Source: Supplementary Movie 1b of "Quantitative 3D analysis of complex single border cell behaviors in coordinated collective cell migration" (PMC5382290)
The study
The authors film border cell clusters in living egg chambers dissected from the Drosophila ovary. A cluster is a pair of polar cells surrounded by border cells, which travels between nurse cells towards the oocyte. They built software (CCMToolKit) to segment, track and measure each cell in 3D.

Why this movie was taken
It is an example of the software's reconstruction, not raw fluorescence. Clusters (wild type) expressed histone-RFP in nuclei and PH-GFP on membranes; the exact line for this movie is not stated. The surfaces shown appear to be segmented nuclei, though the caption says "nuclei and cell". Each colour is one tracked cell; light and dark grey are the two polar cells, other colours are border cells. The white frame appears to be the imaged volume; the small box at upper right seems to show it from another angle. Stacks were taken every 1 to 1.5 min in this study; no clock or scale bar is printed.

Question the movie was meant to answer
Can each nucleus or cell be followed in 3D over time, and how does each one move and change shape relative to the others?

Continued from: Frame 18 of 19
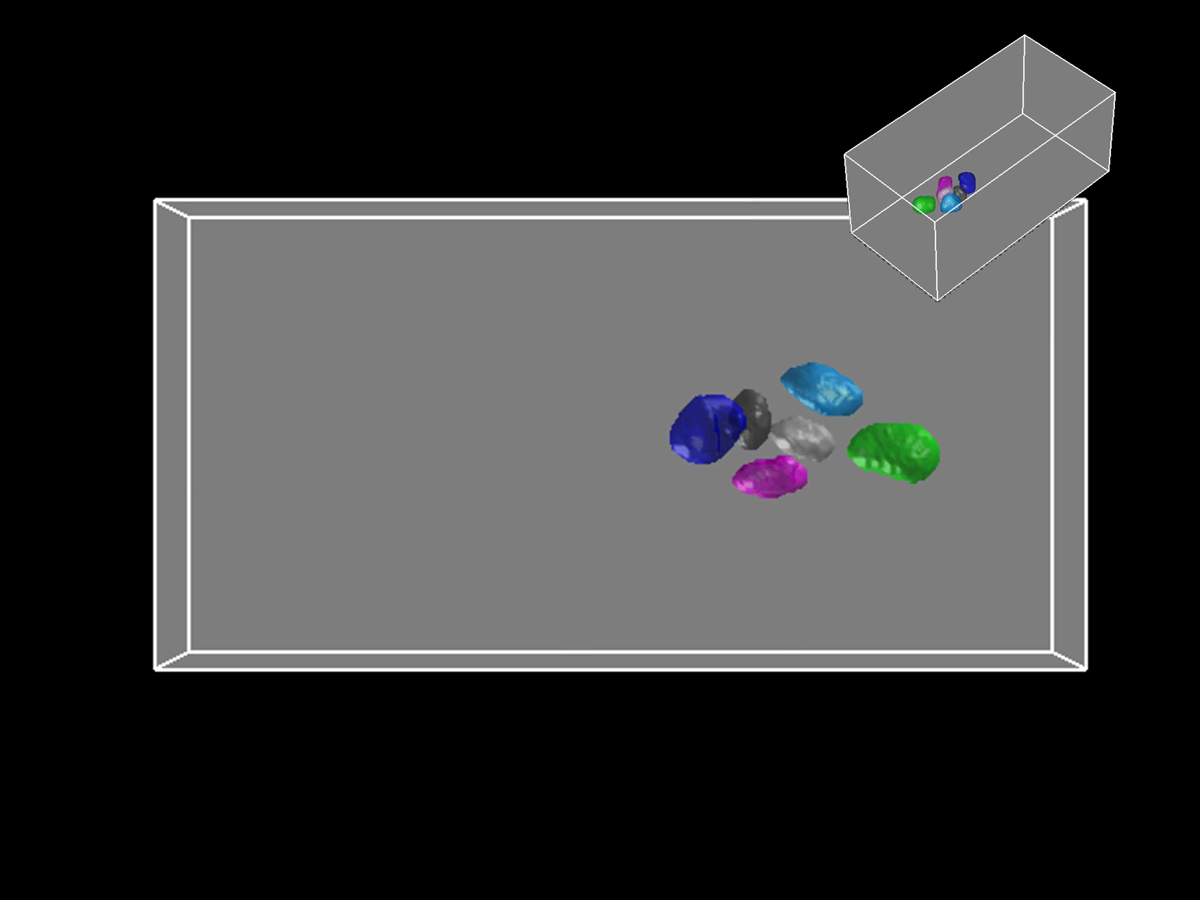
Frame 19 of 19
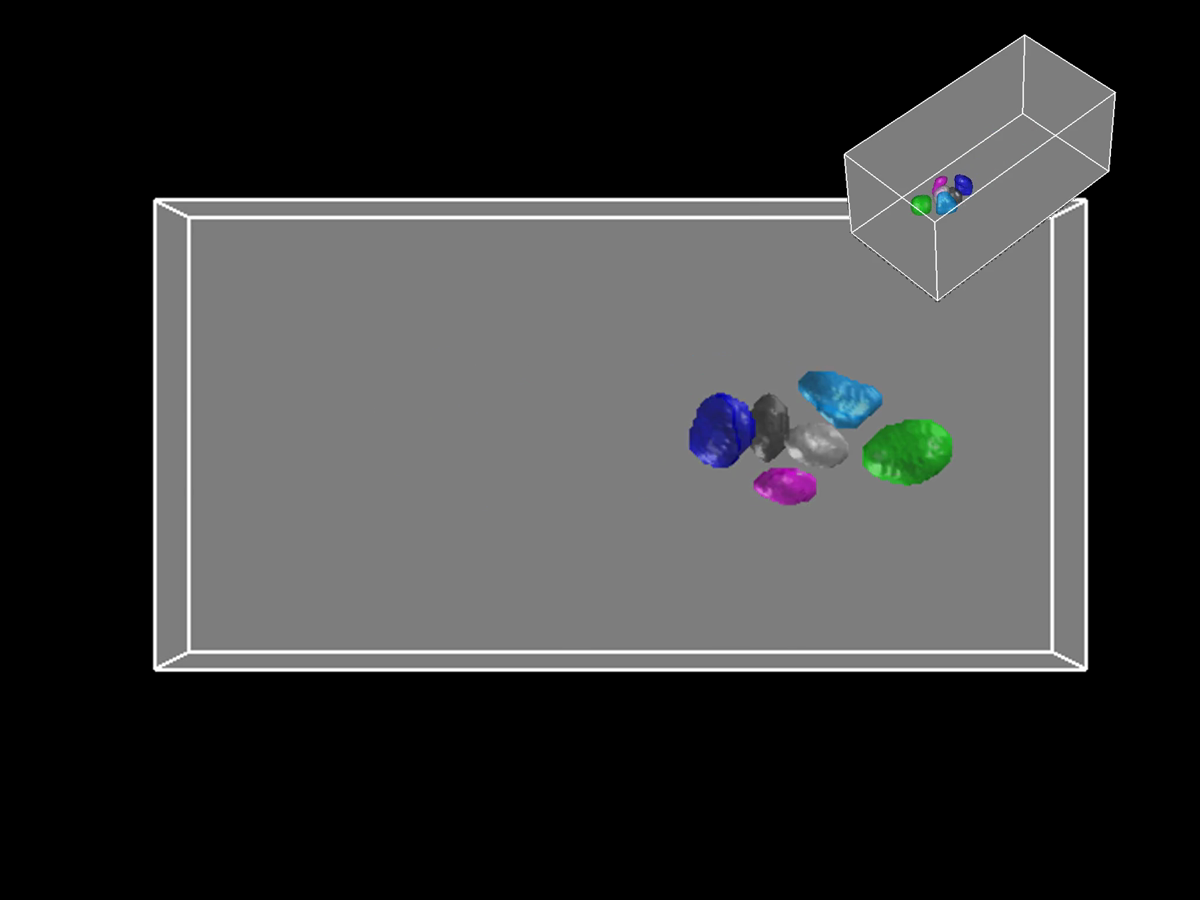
The cluster ends the movie still migrating, now almost in step: all six nuclei advance by similar amounts over this single interval. The passed flanker's nucleus, which had nearly stopped, moves at the common pace again, so its lag within the cell was brief. Over so short a step, slight egg chamber drift could contribute. However, both flankers and the polar pair also shift to the same side while the leader and rear cell barely do, so the nuclei still slide slightly relative to one another.

The rear nucleus shortens along the path, its back edge advancing about twice as far as its front. This is consistent with the rear cell contracting or pressing up behind the polar pair, though turning or segmentation could also explain it.

The leader, the rear cell and the polar pair at the core hold the places they had at the start, despite the temporary overtaking. The two flankers do not: the one that first lagged finishes well ahead of the other, reversing their initial order. Oocyte arrival is not shown.

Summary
Border cells pull a pair of non-motile polar cells between nurse cells toward the oocyte. In other work, polar-cell Unpaired makes them motile, growth-factor signals guide them, and Rac-driven protrusion plus E-cadherin adhesion drive them forward (PMC10693066). If each frame is one stack, the movie spans about 18–27 min.

All six nuclei advance roughly a third of the volume's length, in unequal steps. By frame 5 one flanker's nucleus lags. The rear cell's nucleus overtakes it by frame 8, along one face of the cluster. The lagging nucleus catches up (frames 8–13), and the leader-to-rear distance is shortest at frame 13. The cluster then lengthens by frame 16 and ends slightly longer than it began. From frame 16 the once-lagging flanker is ahead of the other, whose nucleus lags in turn (frames 16–18). The same cell leads throughout, the rear cell finishes last, and the polar pair keeps its order at the core.

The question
Largely answered for movement. Six nuclei keep separate identities throughout, and their relative movements are clear. Frames 1, 5, 11 and 19 show the first flanker's nucleus falling back, recovering and ending ahead of the other. Its net advance is over a quarter greater than the other flanker's, which shared drift cannot explain. In the companion reconstruction of this same cluster, nurse cell boundaries do not travel forward with it.

Shape change is less certain. The leader's nucleus is rounded at frame 11 and tapered at frame 16, but turning could contribute, and the forks at frames 11, 16 and 17 are probably segmentation errors. Cell outlines are absent here. The companion shows them and adds two points: the leader keeps a forward protrusion, and the flankers' nuclear lags occur within cells that do not retreat. Both views come from one segmentation, so without the raw fluorescence I cannot check the tracking. One cluster also cannot show what is typical.

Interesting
1. The flankers' nuclei reverse order while the leader and polar pair hold theirs. In the companion outlines the first flanker's front stays against the leader while its nucleus falls back, so part of the reversal is nuclear movement inside the cell. I am confident of the reversal in this view, but not of its cause. Imaging membranes with E-cadherin, or disabling the linkers that couple nuclei to the cytoskeleton, could separate nuclear positioning from cell exchange.

2. The leader-to-rear distance shrinks by about a third by frame 13, returns to its starting length by frame 16 and ends about a tenth longer. This could reflect a contraction–extension cycle or the changing width of the path. I am fairly sure of the change, measured in projection, but unsure of the mechanism. Myosin and nurse cell membrane markers, with 3D distances across many clusters, could separate these.

3. The leader's protrusion lengthens just before its nucleus surges (frames 3–5, companion view), and the nucleus later tapers forward as the cluster lengthens, then broadens by frame 19. It may be drawn into the protrusion and deformed in a tight passage. My confidence is moderate for the timing and low for deformation. Measuring 3D nuclear volume and shape against gap width, and depleting lamin in border cells, would test this.

